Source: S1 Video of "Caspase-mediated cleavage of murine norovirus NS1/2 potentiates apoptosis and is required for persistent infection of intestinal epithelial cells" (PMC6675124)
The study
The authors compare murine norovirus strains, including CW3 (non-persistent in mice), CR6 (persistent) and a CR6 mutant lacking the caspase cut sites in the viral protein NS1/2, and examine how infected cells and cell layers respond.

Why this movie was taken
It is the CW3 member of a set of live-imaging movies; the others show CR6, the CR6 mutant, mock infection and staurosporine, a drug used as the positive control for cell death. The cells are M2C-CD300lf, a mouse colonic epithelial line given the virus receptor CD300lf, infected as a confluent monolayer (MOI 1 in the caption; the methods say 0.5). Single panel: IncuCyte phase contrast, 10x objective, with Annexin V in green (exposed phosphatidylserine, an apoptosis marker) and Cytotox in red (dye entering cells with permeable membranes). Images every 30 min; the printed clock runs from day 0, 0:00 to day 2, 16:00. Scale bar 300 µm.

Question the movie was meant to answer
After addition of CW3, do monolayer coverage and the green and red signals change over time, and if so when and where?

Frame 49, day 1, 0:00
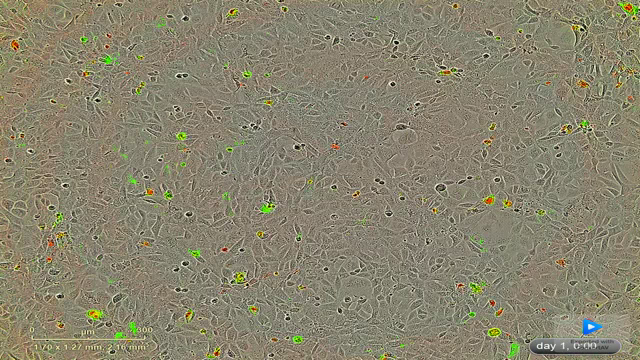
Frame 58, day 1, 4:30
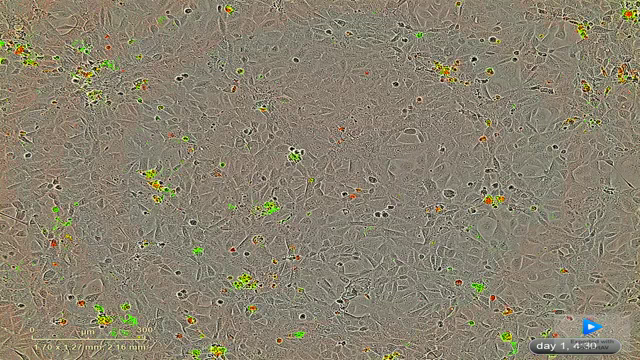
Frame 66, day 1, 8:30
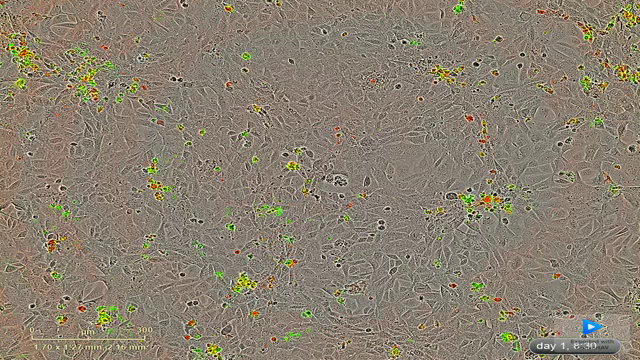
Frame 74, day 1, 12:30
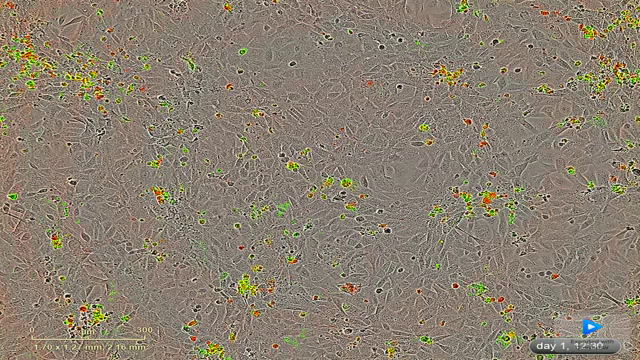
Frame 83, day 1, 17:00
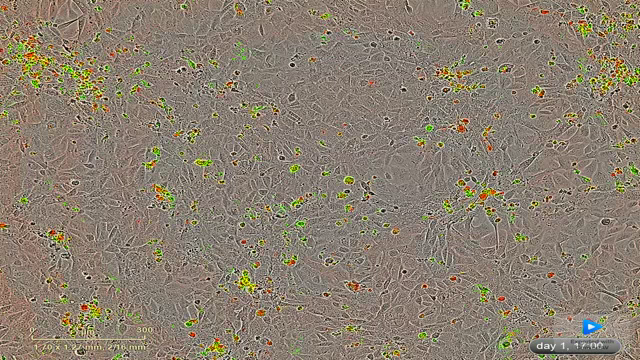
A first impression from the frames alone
Neighbours in a focus die more synchronously than cells infected at the same time elsewhere. Seen: around the left-of-centre corpse several cells darken and pull in together by frame 52 and form one labelled cluster by frames 56 to 58; the later strip goes from mostly attached to blebbed and labelled in about two hours. Scattered first deaths are instead spread over many hours from about 17 h, although virus was added to all cells at once. Inference: if infection of each neighbour were independent, second-round death times should be at least as spread as the first round. Tight local timing suggests a shared trigger on top of infection: a factor or ion flux from the ruptured corpse, mechanical pull, junctional signalling, or a high local virus dose.

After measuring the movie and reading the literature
Neighbours of dead infected cells die hours later
In three hand-checked spots of a gut-cell layer given mouse norovirus, cells beside an earlier dead cell began to die about 10 to 12 hours after it, nearly together in two of the three, which fits a local second round of infection better than an immediate death signal, though infection itself was not seen.

The cause cannot be tested in these movies: there is no viral reporter and no block of late infection. What can be seen is timing.

Tight local death occurs in 2 of 3 hand-checked CW3 foci, and in the strip. Left of centre, cells beside a Cytotox-positive corpse darken at frame 52, bleb by 53-54 and carry label by 56-58. An upper-left focus collapses within one 30-min step, frames 52 to 53. The strip darkens by frame 84 and gains label over 86-89. The right-of-centre focus is a counter-example, dying over about 6 h. Patches may be only a few cells, since blebs are smaller than cells.

As a rule the synchrony is weak. Only 16 of 381 label onsets lie in bursts (5.5 expected), and local spread is 10.05 h against 11.9 h after shuffling; mock and staurosporine also show tight neighbours. The reader compared the tightest patches with all scattered deaths.

The informative number is the delay. In 3 of 3 foci the index corpse was labelled first (frames 31, 32, 38) and neighbours began to bleb at about 52-54, 53 and 57-62, near 10-12 h later. Across the field, early CW3 deaths have extra neighbours dying 9-14 h later within 75 um (58 pairs, x1.51), not farther away; the mutant agrees (x1.38, plus one hand-checked focus), while mock and staurosporine do not. Against this: the window was chosen after seeing the profile; CR6 lacks it (x0.87) and has an excess at 2-10 h; later CW3 deaths lack it (x1.06); a 0-2 h excess also exists in all three infected movies; and the paper sees no significant rise in CW3-positive cells by 32 h.

The reader assumed every cell was infected at time zero. The paper reports about 10% positive at 14-24 h. Neighbours are therefore probably second-round cells infected together, and a shared start gives shared timing without a shared trigger. An immediate trigger from the index corpse is disfavoured by the delay; late coupling among infected neighbours is not excluded.

The paper argues for death-linked spread but plots whole fields. Rotavirus imaging already reports index death followed by a local, faster second round driven by high local virus rather than calcium waves. What remains new is the norovirus lag in a handful of foci. A viral reporter with a caspase reporter, and neutralising antibody added after the first deaths, would decide.

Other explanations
1. Immediate trigger from the index corpse's rupture: about 0.05. Against: the index is Cytotox-positive about 10 h before the clusters. For: the 0-2 h pair excess and one neighbour of the left-of-centre index blebbing within about an hour of it, although first-round cells or fragments could give that.
2. Late coupling among infected neighbours (pull, junctional or soluble signal), on top of second-round infection: about 0.1. For: cells pull together before blebbing; upper-left patch goes in 30 min. Against: right-of-centre focus is spread over 6 h. Not excluded.
3. Fragmentation of one or two cells, split or moving labels: about 0.1 as the whole explanation, and a real contributor to the counts, since short-range excess also appears in staurosporine and, less surely, mock. Against: several separate dark bodies in the left-of-centre and S3 foci.
4. Local state (density, receptor level) making neighbours alike: about 0.05; does not predict the lag.
Selection also matters under all of these: the tightest clusters were compared with all scattered deaths; the population effect is 15%.

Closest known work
Nearest: PMC11854656 (opened, passages), rotavirus in MA104 cells imaged every 30 min: the first infected cell dies, a second round forms a restricted colony around it faster than the first; high local virus explains the speed, P2Y1 calcium waves do not. Same: index death, then local second round. Differs: viral reporter, infection onset rather than neighbour death times. Left as new: only the norovirus case and its roughly 10-12 h index-to-neighbour death lag, in three CW3 foci and one mutant focus.
PMC6675124 (source, opened): same cells; argues for death-linked spread of CR6, whole-field measures.
PMC12212872 (opened, passages): murine norovirus NS3 mutant with earlier death and egress; population assays; no foci in passages read.
PMC5094736 (abstract only): HIV cell-to-cell spread gives earlier gene expression by multiple infections per cell.
PMC10790754, PMC11740935 (abstracts only): rotavirus intercellular calcium waves; a lead for the shared-trigger rival, not tested here.

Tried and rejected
Phase-texture step onset on 10-px tiles: failed validation (24.8% of tiles in mock against 16.6% in CW3; known foci gave scattered times), not used. First registration script gave no output, replaced. Pair test on label onsets: short-range excess in CW3 and CR6, but larger in staurosporine, so not a virus-specific trigger. Lag excess for later index events (frames 47-80): none in CW3, CR6 or mutant. The first reader's proposed test, first blebbing time of every cell, was not done: cells are too small at 2.7 um per pixel and 30 min for reliable hand scoring. Number of index corpses that never seeded a focus: not counted.

